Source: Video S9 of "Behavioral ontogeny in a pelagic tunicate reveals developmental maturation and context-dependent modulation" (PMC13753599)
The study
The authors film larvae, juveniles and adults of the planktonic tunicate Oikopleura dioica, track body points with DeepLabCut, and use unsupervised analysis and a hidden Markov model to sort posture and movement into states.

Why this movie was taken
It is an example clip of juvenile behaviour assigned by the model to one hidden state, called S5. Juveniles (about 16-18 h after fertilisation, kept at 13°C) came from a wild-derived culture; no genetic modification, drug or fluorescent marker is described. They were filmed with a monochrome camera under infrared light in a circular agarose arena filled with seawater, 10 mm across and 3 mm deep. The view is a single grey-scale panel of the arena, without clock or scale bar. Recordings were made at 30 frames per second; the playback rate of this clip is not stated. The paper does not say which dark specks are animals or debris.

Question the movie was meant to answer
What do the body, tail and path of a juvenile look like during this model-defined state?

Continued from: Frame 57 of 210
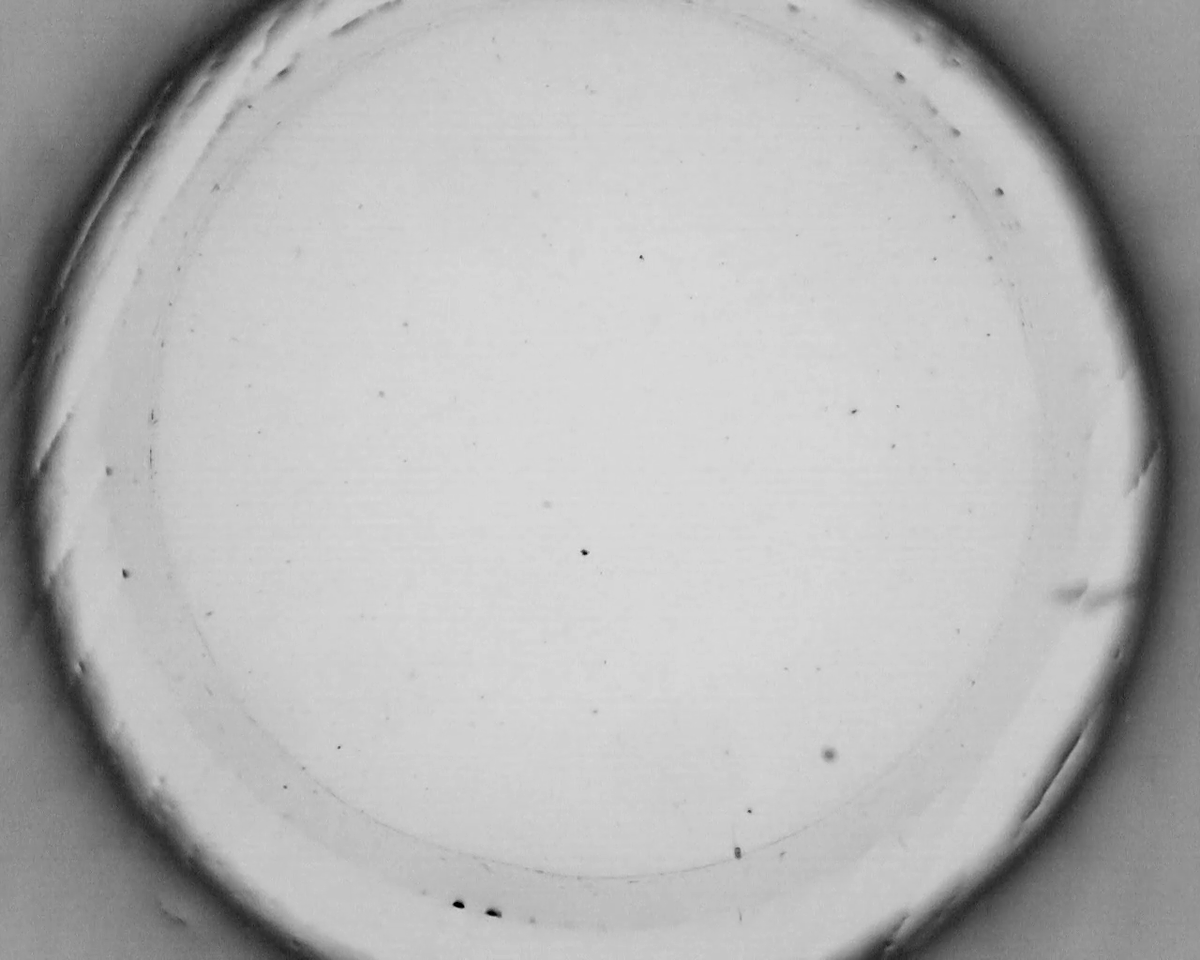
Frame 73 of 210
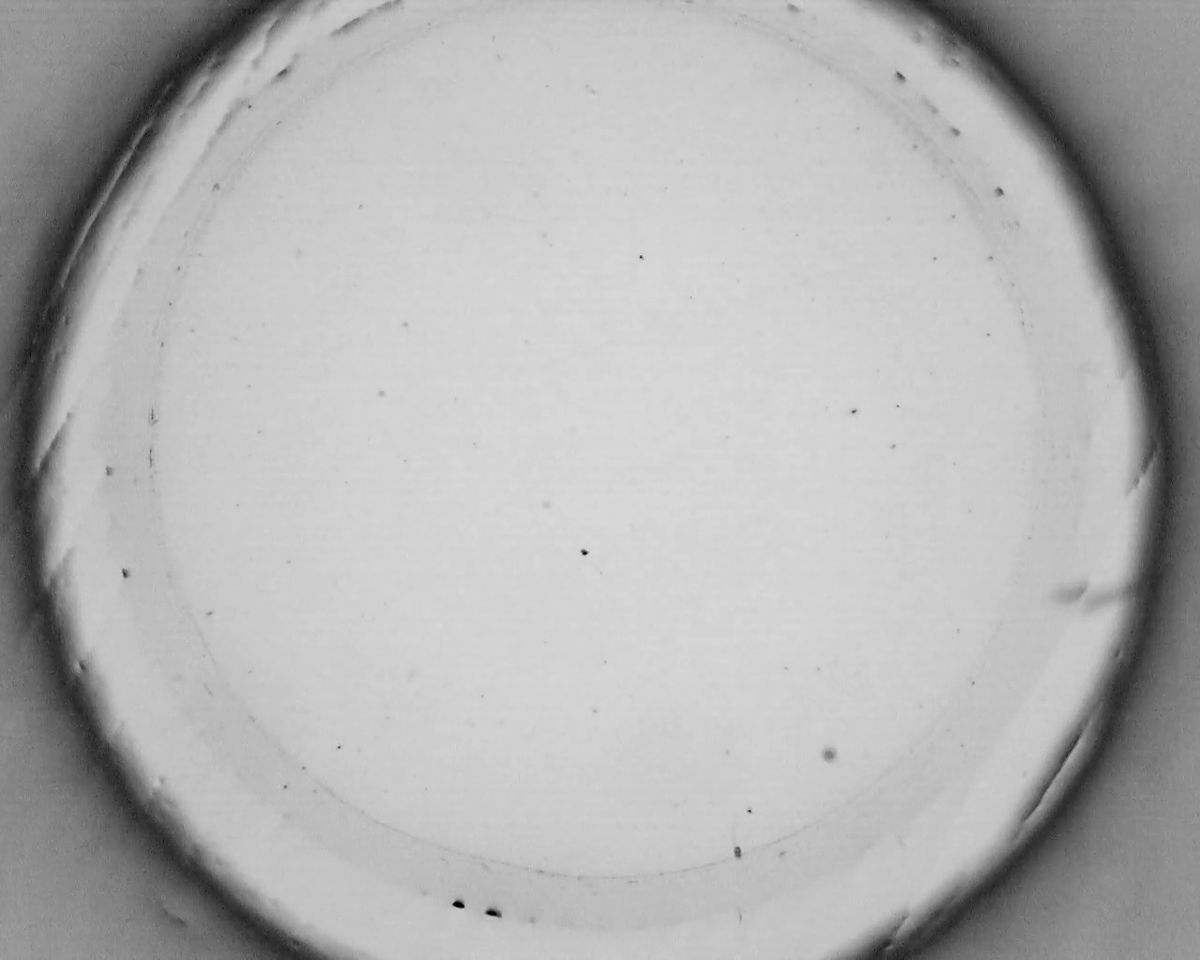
The juvenile does not swim, but its slow drift is clear again: over these 16 steps, about 0.5 s if they are consecutive recording frames, the trunk creeps about 6 µm further toward the arena centre, while the speck near the centre and the two dark bodies on the rim stay fixed. Its outline, which had been lengthening, is now slightly shorter, so the animal is probably still turning slowly in pitch.

The tail line runs from the trunk toward the arena centre in the same direction as before, with no sweep, and its contrast comes and goes with compression. It is roughly 0.25 mm long, short for a juvenile tail lying flat, so it is probably tilted or only partly resolved because it is transparent.

Drift and turning without bending fit an animal carried passively, with rhythmic motor drive probably absent. S5 then looks like quiescence in the water rather than immobility on the floor.

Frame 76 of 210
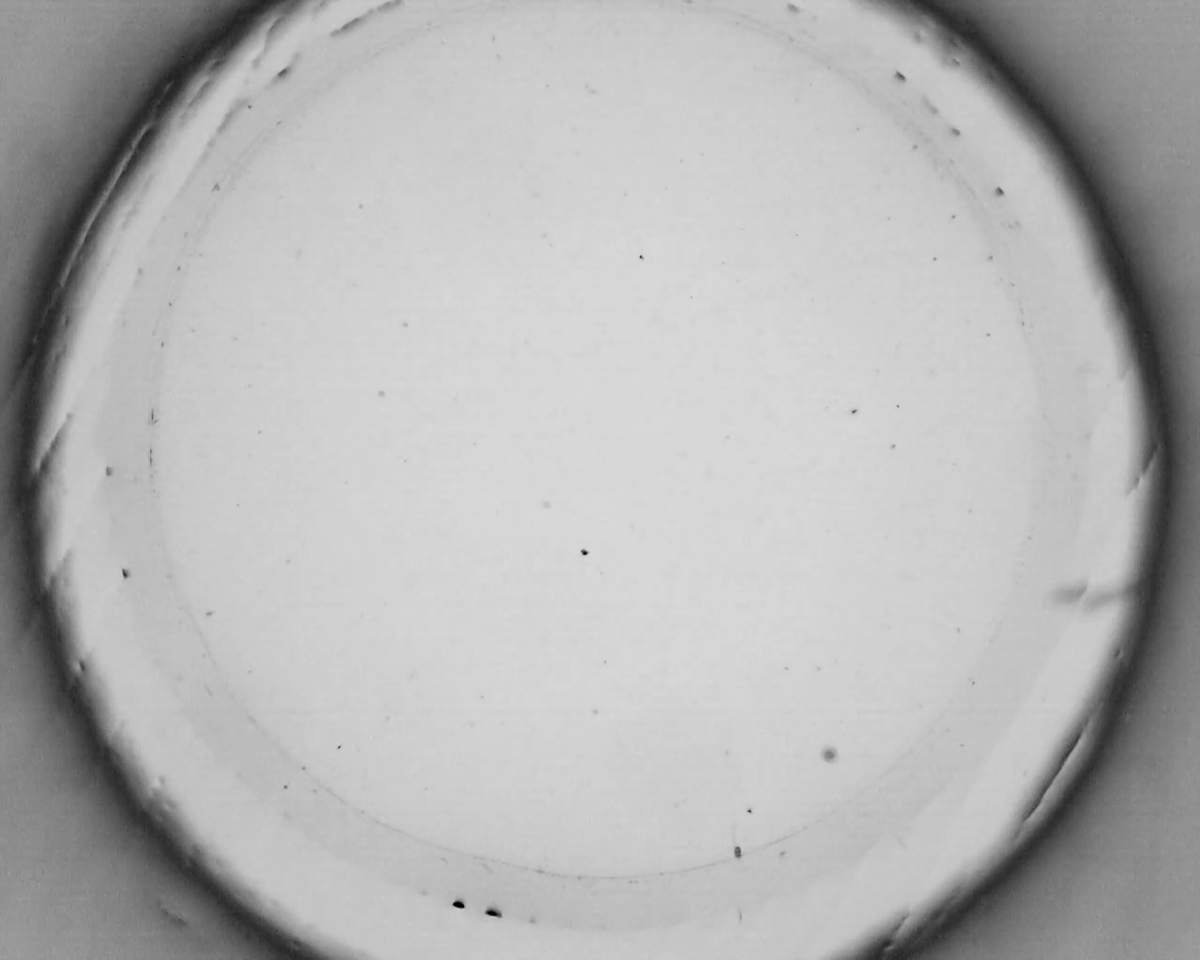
The juvenile shows no visible activity over these three steps, about 0.1 s if they are consecutive recording frames. Any creep is below detection, the tail line keeps its direction, and the compact speck near the arena centre and the two dark bodies on the rim stay put, with no change beyond the frame-to-frame flicker.

The simplest reading is still that the caudal motor neurons are not driving rhythmic contraction of the tail muscle, but so short an interval adds little to that case. It cannot rule out rare bouts or bends too small to resolve.

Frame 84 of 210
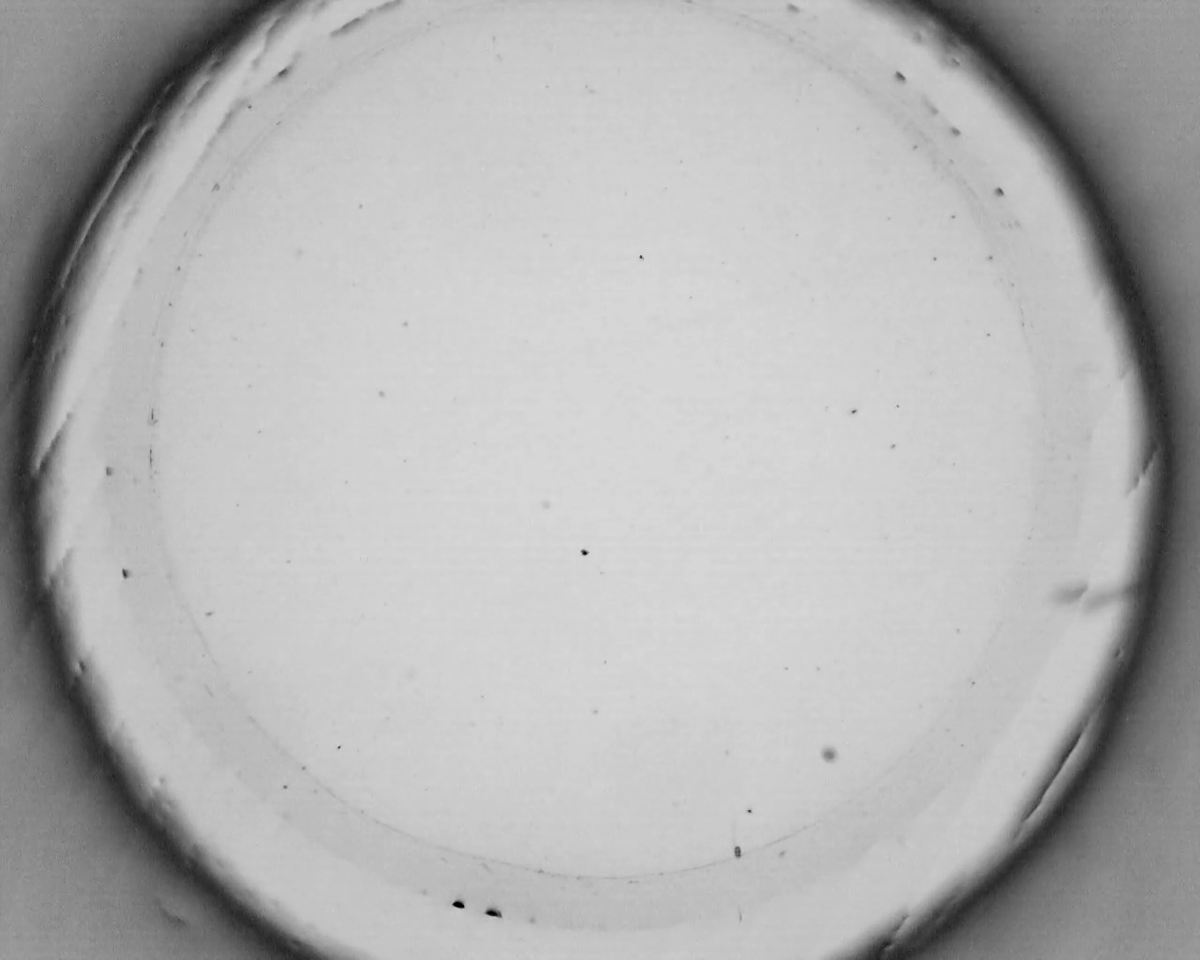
The juvenile still does not swim. Over these eight steps, about 0.3 s if they are consecutive recording frames, the tail line keeps its direction and the trunk moves only about 1 µm, near the limit of detection. The compact speck near the arena centre does not move, and fainter specks on the floor come and go only with the compression flicker.

In 2.8 s since the first frame the trunk has nevertheless crept about 16 µm toward the arena centre, always the same way. That is far too slow for swimming but more than a trunk fixed to the agarose would show, so the animal is probably drifting or settling with its tail held still. Its caudal motor circuit is probably still not driving rhythmic contraction of the tail muscle, which extends the quiescent reading of S5.

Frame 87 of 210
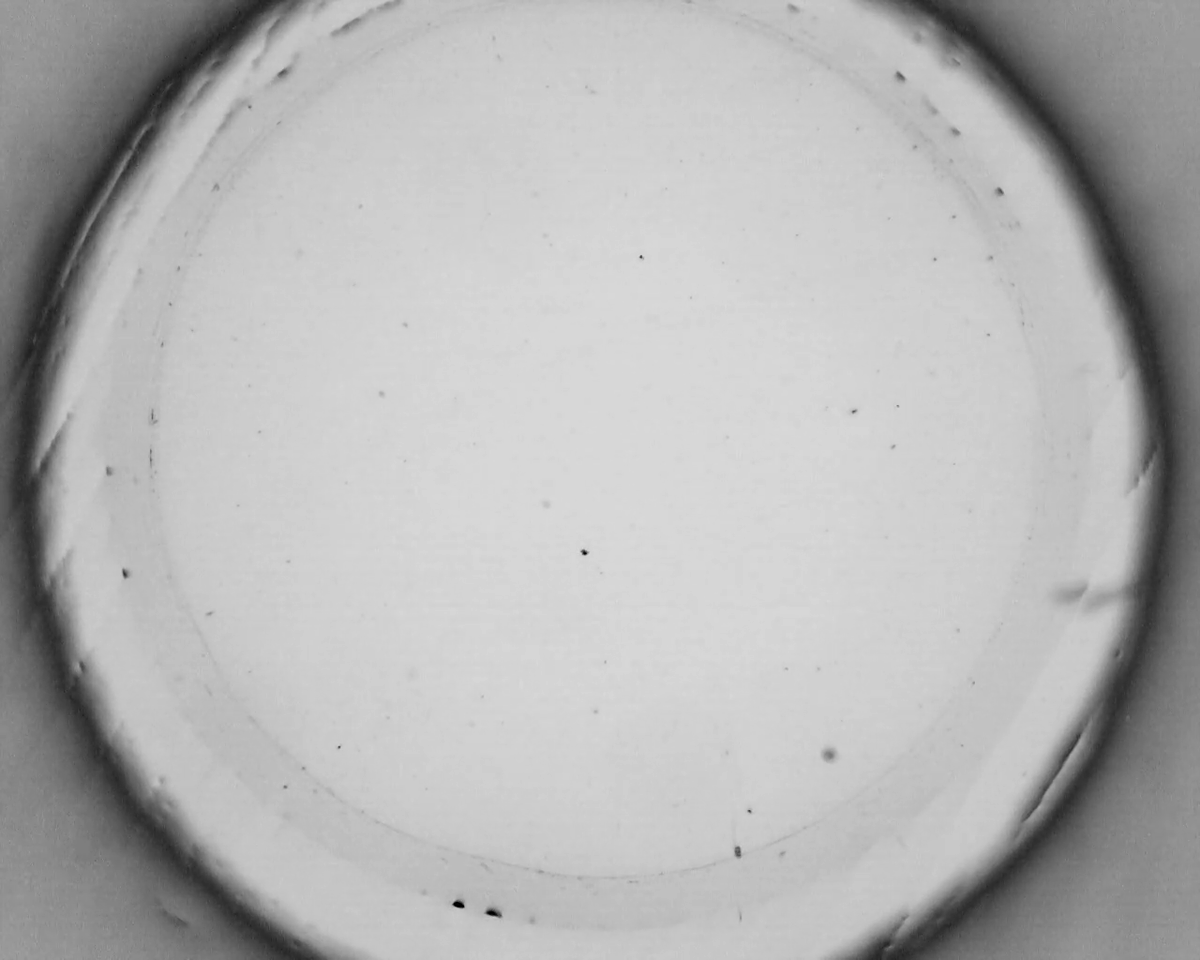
The juvenile shows no visible activity over these three steps, about 0.1 s if they are consecutive recording frames. The trunk moves by no more than about 1 µm, the tail line keeps its direction, and the compact speck near the arena centre and the two dark bodies on the rim stay put.

Its tail muscle is still producing no resolvable bend or thrust, probably because the caudal motor neurons are not driving a rhythm. The interval is too short to add much to the quiescent reading of S5, and it does not exclude rare bouts.

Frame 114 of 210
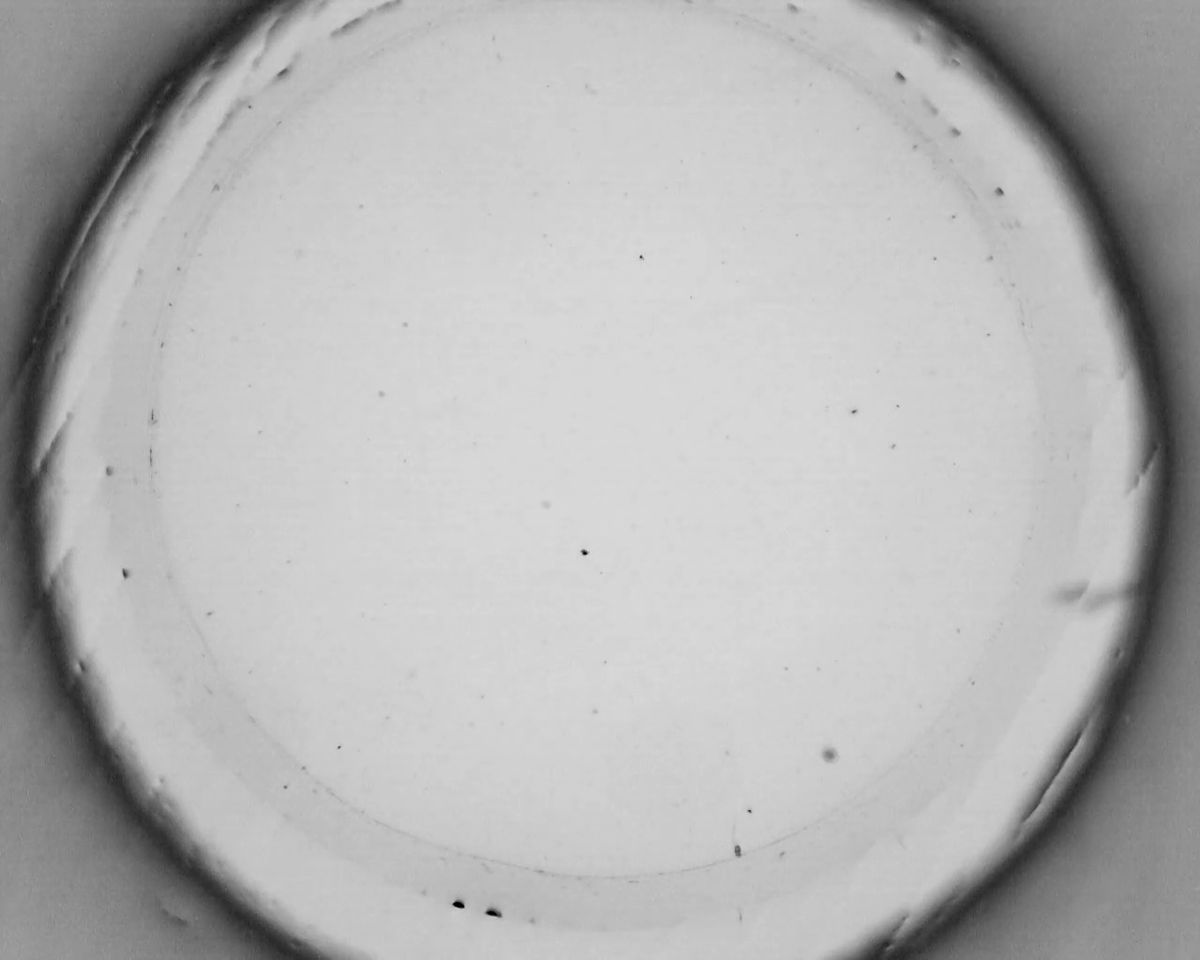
The juvenile drifts steadily without swimming. Over 27 frames, about 0.9 s if these are consecutive recording frames, its trunk creeps another 8 µm or so toward the arena centre, while the speck near the centre and the two dark bodies on the rim do not move. A creep of about 9 µm per second is hundreds of times slower than swimming and shows no stop-and-go pattern that would match tail strokes.

The middle of the tail is now clearer than before, while its direction is nearly the same. Other specks have not sharpened with it, so the tail is probably turning into the plane of focus as the animal slowly tilts in the water. This makes a trunk resting firmly on the agarose unlikely.

The caudal motor neurons are probably not driving the alternating contractions that make thrust. S5 looks increasingly like sustained quiescence with passive drift, though rare bouts remain possible.

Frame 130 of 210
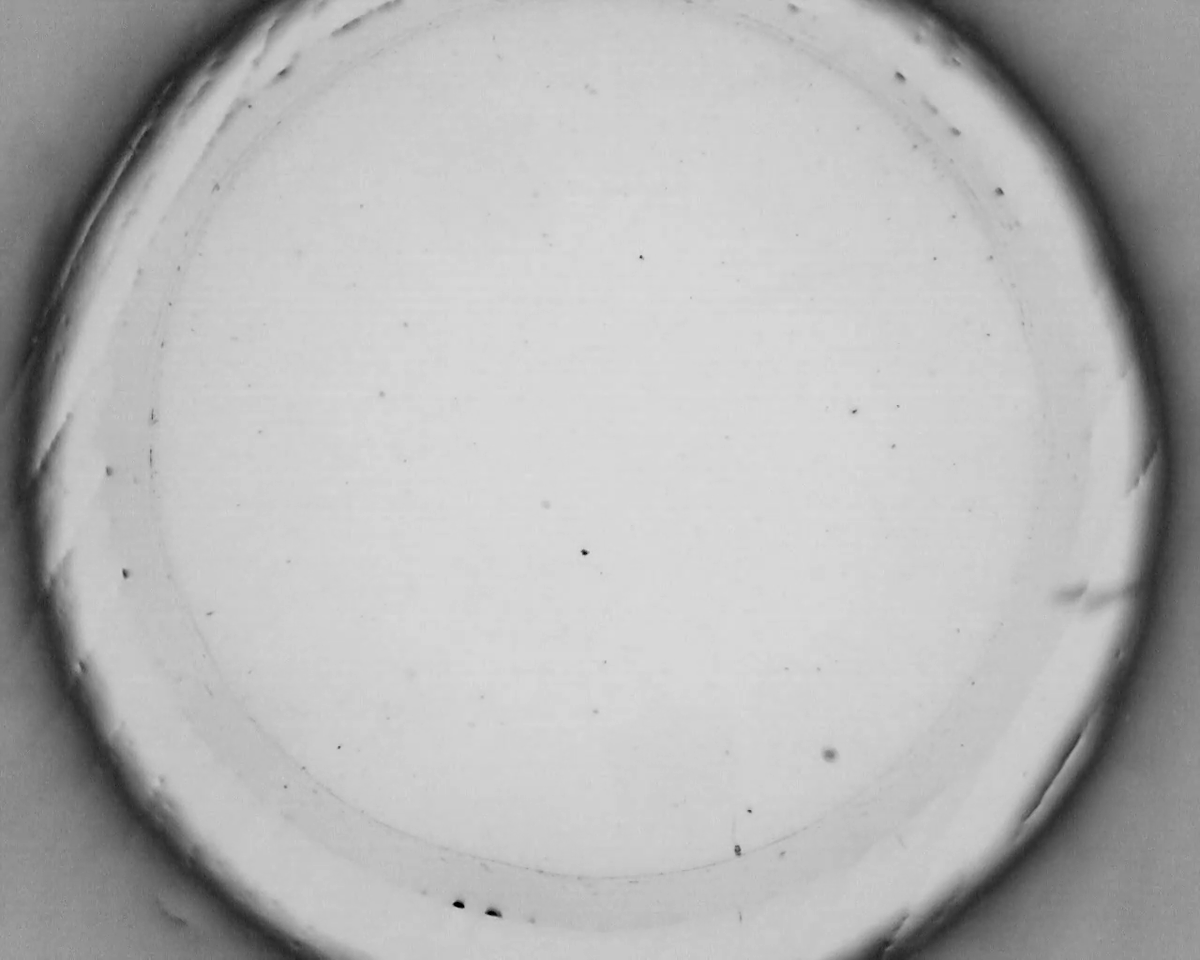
The juvenile keeps drifting without swimming: over these 16 frames, about 0.5 s if they are consecutive recording frames, the trunk creeps about 7 µm toward the arena centre, while the speck near the centre and the two dark bodies on the rim keep their place. The tail shows no beat.

The trunk outline shortens by about 5% and its middle becomes paler between darker ends. Together these suggest that the animal is tilting slowly, so that the trunk is foreshortened and different inner organs line up in the light path; which organs cannot be told here.

The caudal motor neurons are probably still not driving the alternating contractions that bend the tail, which fits S5 as quiescence. It does not exclude rare bouts.

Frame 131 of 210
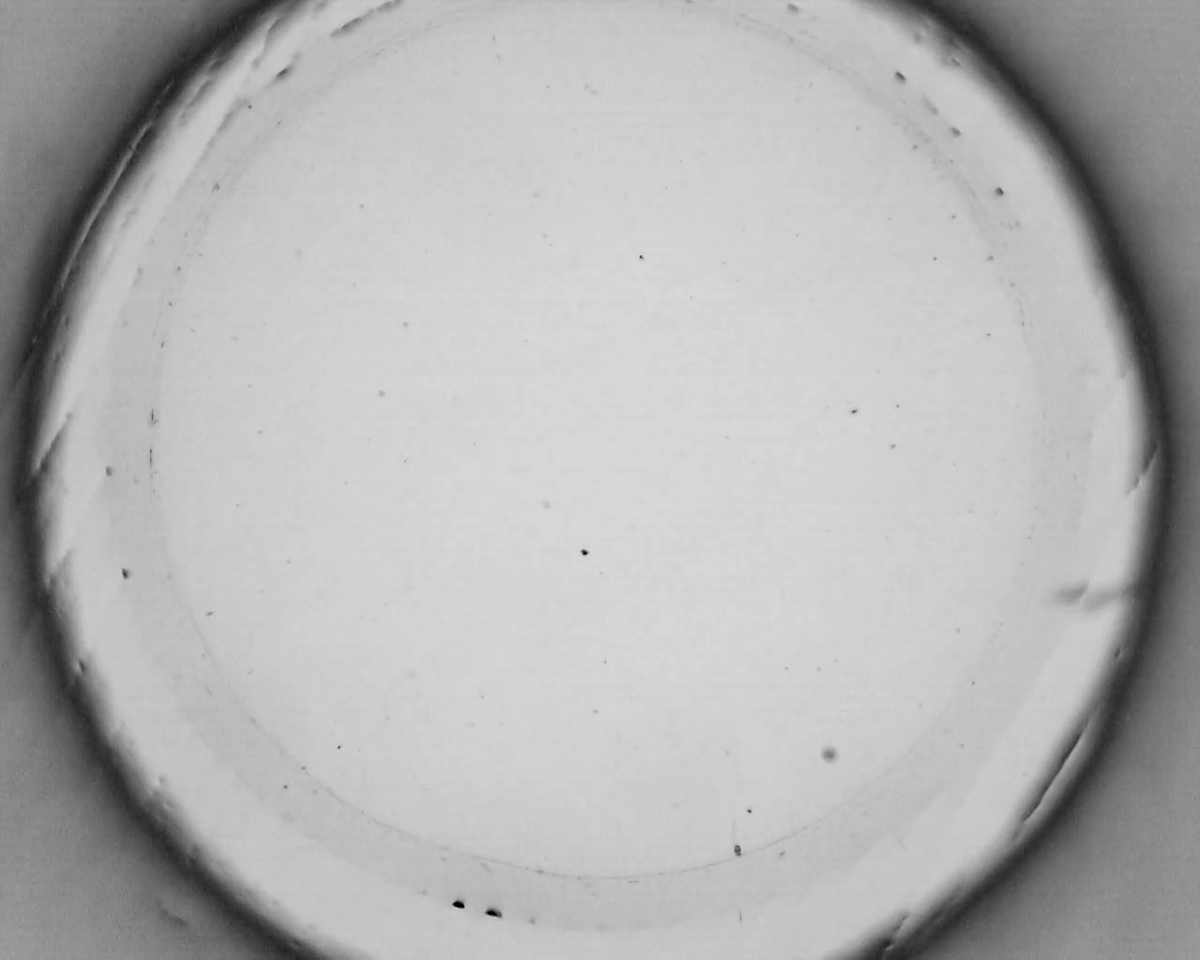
The juvenile shows no visible activity over this single step, about 33 ms if these are consecutive recording frames. The trunk with its paler middle, the tail line and the other specks all keep their place, and the only differences are flicker in contrast across the floor.

At the slow drift seen so far, the trunk would move well under 1 µm in this time, too little to detect. The tail muscle bands are still producing no resolvable bend, probably because the caudal motor neurons are not driving a rhythm, but one step adds almost nothing to the quiescent reading of S5.

